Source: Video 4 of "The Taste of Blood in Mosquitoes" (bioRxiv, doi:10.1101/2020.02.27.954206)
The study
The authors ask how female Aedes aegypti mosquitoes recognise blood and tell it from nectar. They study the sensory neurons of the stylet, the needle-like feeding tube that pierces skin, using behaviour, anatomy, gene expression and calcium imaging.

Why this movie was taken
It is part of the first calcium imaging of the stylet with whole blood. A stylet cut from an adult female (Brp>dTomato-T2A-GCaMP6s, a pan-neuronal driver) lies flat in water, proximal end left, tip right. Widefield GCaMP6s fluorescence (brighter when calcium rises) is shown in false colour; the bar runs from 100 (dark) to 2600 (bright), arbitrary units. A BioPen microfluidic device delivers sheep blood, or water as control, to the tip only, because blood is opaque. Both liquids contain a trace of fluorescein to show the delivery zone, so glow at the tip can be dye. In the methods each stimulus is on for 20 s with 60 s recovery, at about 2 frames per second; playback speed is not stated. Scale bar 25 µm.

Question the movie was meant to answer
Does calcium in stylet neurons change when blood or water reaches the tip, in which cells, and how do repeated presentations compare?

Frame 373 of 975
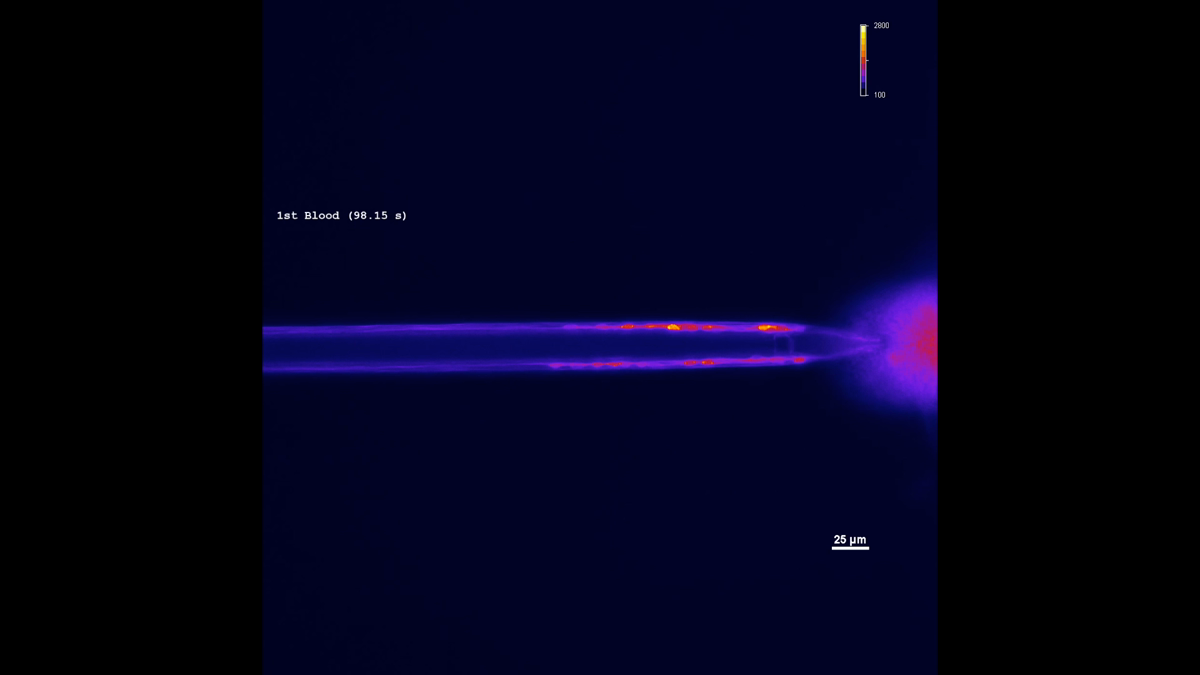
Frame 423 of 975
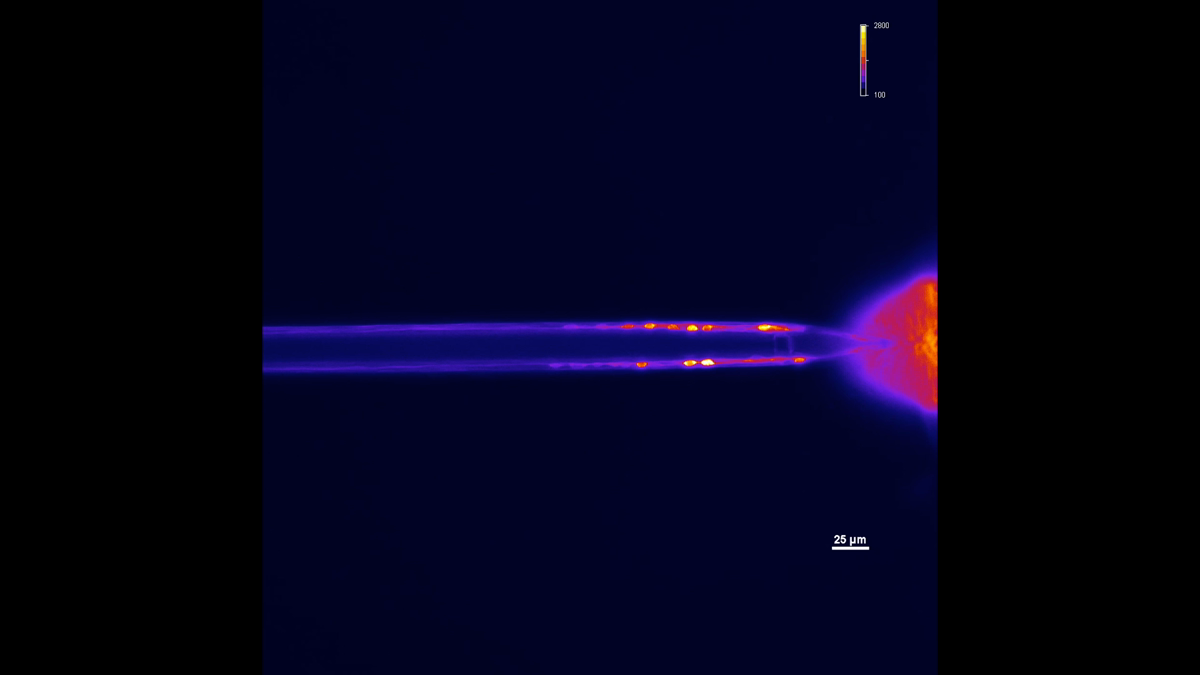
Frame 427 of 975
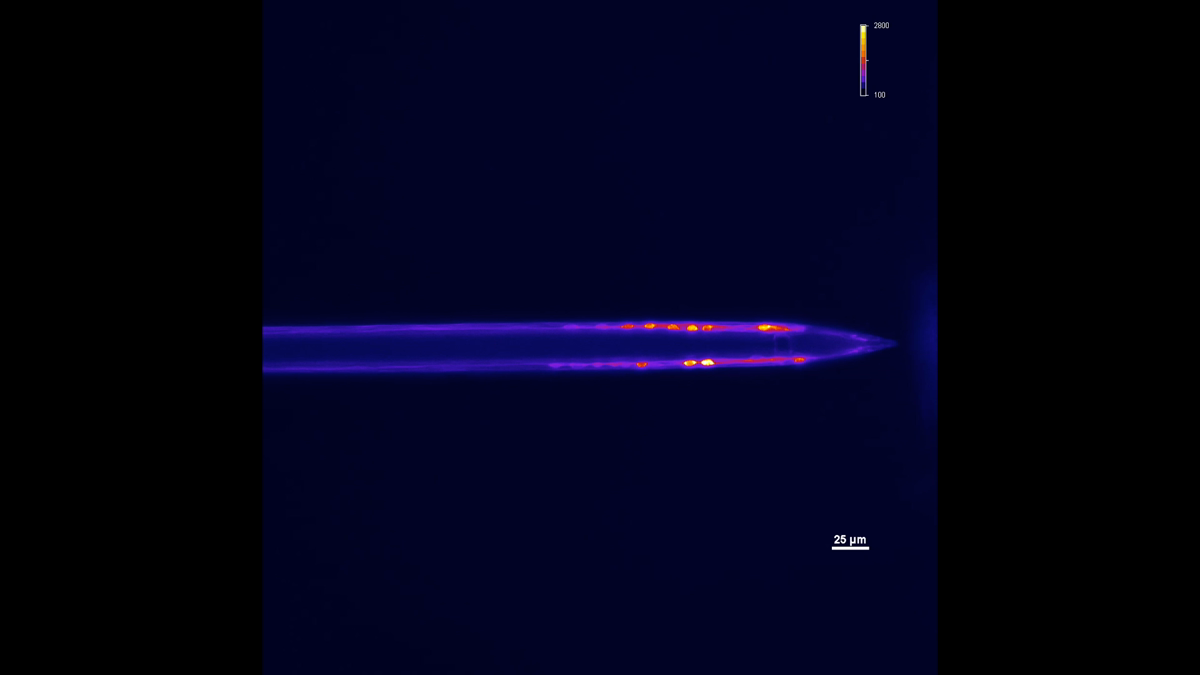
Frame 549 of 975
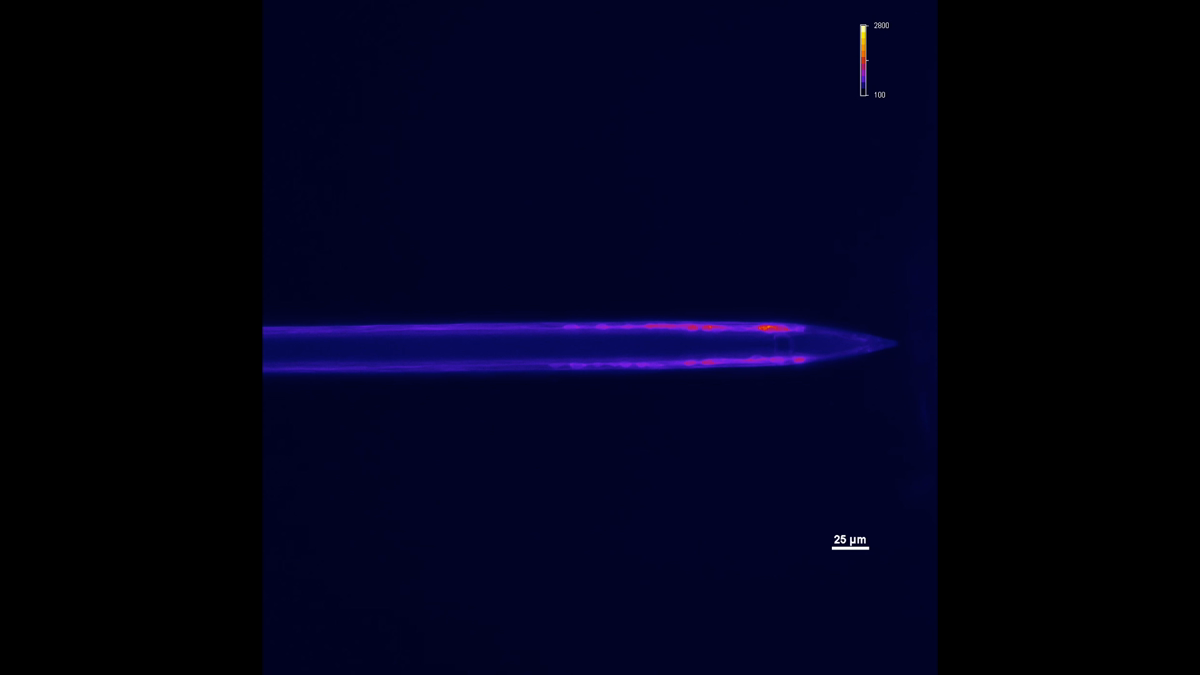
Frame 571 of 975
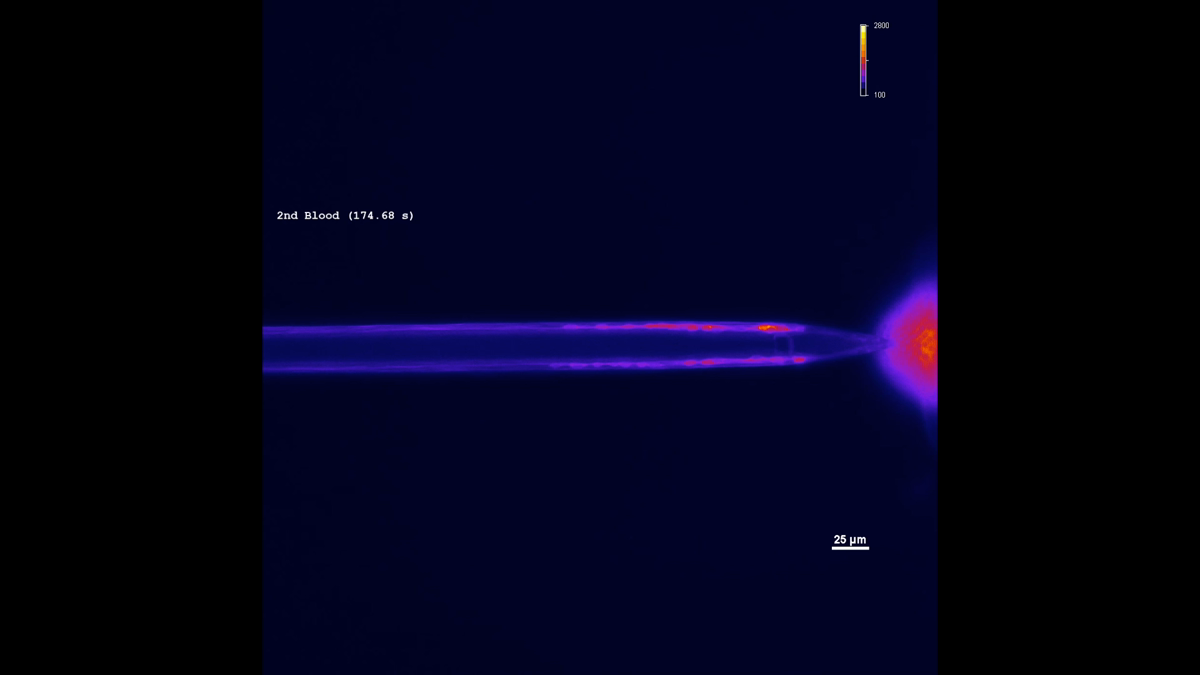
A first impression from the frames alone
Only the fast-adapting neurons weaken from one blood pulse to the next; the sustained neurons repeat. Seen: the soma about 150 µm back is the clearest first responder at frame 373 and is bright at 391. It reaches only about 60-70% of that rise in pulse 2 (586) and about half in pulse 3 (780). Proximal somata of the pair's row fall to about 35-50%. The sustained pair and the slow climber about 140 µm back rise about as far each time. Resting signal recovers between pulses, so the weakening is not leftover calcium. Inference: one population may report blood arrival and lose sensitivity over minutes, while another reports continued presence. Caveats: the pair is near display saturation, and plumes 2 and 3 covered less of the tip at first.

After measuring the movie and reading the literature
Brief blood-taste responses shrink with each blood pulse
In one recording of one mosquito stylet, all five neurons that answer blood with a brief burst peaked lower on later deliveries while most steady responders kept their peak, but the deliveries differed and whether the neurons or the blood signal changed is untested.

What cannot be decided comes first. This is one train of three blood pulses in one stylet; the pulses were not matched and no single ligand was given. The cause of the change is therefore untested.

What is seen is clear. Of 13 responding cells, 5 answer blood briefly, and all 5 peak lower in later pulses, ending at 0.37-0.74 of the first. Of the other 8, 6 end at 0.94-1.03 and 2 at about 0.85. The white display ceiling flatters one cell of the pair, but unsaturated pixels and cells tell the same story. Drift, bleaching, dye spill and ROI size do not explain it. Against the first reader's wording, the total response falls in all 13 cells, the slow ones included (to 0.67-0.96). The steady cells keep their peak, not their whole response.

Delivery explains a good part. The first pulse came as a diffuse cloud that covered the tip at once; later ones crept back along it. Every cell rose more slowly in pulse 2 (13 of 13), and 4 of 5 brief cells lost mainly their onset peak. From pulse 2 to 3 something more selective happens: rising slope falls to 0.62-0.75 in 4 of 5 brief cells but stays at 0.99-1.19 in 7 of 8 others. That supports a change specific to those four. It is not proof: a one-frame timing error alters fixed-time comparisons, and dye read near the shaft nearly predicts the T192 drop without fatigue.

The change could be in the cell or in the blood. In Video 5, one female, the 3 briefest cells of 10 respond in a sustained way to Mix+ATP after blood, so there brevity depends on the ligand. Only 2 of the 3 double their peak; the third gains 1.17-fold, and two approach the display ceiling. The paper's ATP class is weak to blood, strong to Mix+ATP and often proximal, so the brief cells may belong to it. That is inference, and I put the full idea at 0.3.

The paper calls responses stable and plots three-trial averages, with modest declines in one female. Its example neuron with two peaks repeats well, which counts against a general rule. What is left as new is small but real: a weakening, in this train, concentrated in the brief responders. Matched plumes, ATP alone, and blood treated to remove ATP would decide.

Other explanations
1. Loss of sensitivity in the brief cells (first reader), about 35%. For: part 2 above; a one-gain adapting filter driven by dye at x=375 leaves gains of 0.78 / 0.60 (T192) and 0.67 / 0.43 (B134), about 1 for T211, T169, B210, B227. Against: in Video 5 (another recording, appearing to be another stylet) 3 of 3 briefest cells give a sustained response to Mix+ATP 80 s after blood (late/peak 0.37 to 0.95, 0.39 to 0.91, 0.59 to 0.84), so brevity there is ligand-dependent and no broad fatigue is evident. But only 2 of 3 are doubled in peak (2.2x, 2.1x; B358 only 1.17x), B437 and B358 come near the ceiling, and dose and ligand differ. An OFF bump in B117 is +73, +8, +48 over pulses 1-3, not a steady decline.

2. Brief cells are ATP-class neurons and blood's ATP signal is transient and shrinks, about 30%. Inference. For: the ATP class is weak to blood, strong to Mix+ATP, about 5 per female and often proximal; 5 brief cells here lie proximal to the pair; in Video 5 brevity in blood goes with Mix+ATP/blood ratio (Spearman -0.82, p=0.004, 10 cells of one female). Against or missing: ATP not measured, no ligand given here, B358 is a poor fit, and identity across females is not fixed by position. Lysis of red cells in the water bath is a guess.

3. Coverage alone, about 25%. For: all cells slower in pulses 2 and 3; x=345 dye with one gain predicts T192 0.70 / 0.63 against 0.68 / 0.53 seen. At x=365 B117's best one-gain fit predicts 0.67 / 0.54 against 0.67 / 0.37. Brief cells might serve pores the plume covers differently. Against: part 2 dissociation. Widefield dye is a poor proxy, so this is not excluded.

4. Bleaching, drift, ceiling, leftover calcium, dye spill: about 5%.

Shares are for the cause of the selective drop beyond arrival speed, except rival 3, which denies that there is one.

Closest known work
Nearest: the source preprint 10.1101/2020.02.27.954206 (opened). Same preparation and repeated blood, diverse waveforms; it concludes stability. Left as new: in one train, weakening confined largely to the 5 brief cells in peak terms.
PMC10656072 (opened by keyword): Drosophila taste neurons whose firing declines during a stimulus and rises at offset. Same: ON/OFF dynamics. Differs: electrophysiology of the fly labellum; passages read show no class-selective decrement over repeats.
PMC8709573 (opened by keyword): Drosophila larval taste neurons with ON, OFF and late calcium responses. Same: kinetic diversity; differs: no such decrement in the passages read.
Not opened, seen in searches only: PMC10938694, PMC6580577. The peer-reviewed version of the source was not found.

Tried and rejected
Rejected: leftover calcium, bleaching, drift; dye spill, since dyed water gives no signal in brief cells; ROI size; ceiling as the sole cause. Not rejected: coverage, only weakened. Withdrawn: 'sustained neurons repeat' as a statement about the whole response (areas fall in 13 of 13), and 'roughly twofold' Mix+ATP gain for all brief cells in Video 5 (2 of 3). Could not be run: matched plumes, varied rests, single ligands, reversed order, a second stylet with repeated blood. Video 3 was tried as a repeat of kinetics and is too short.

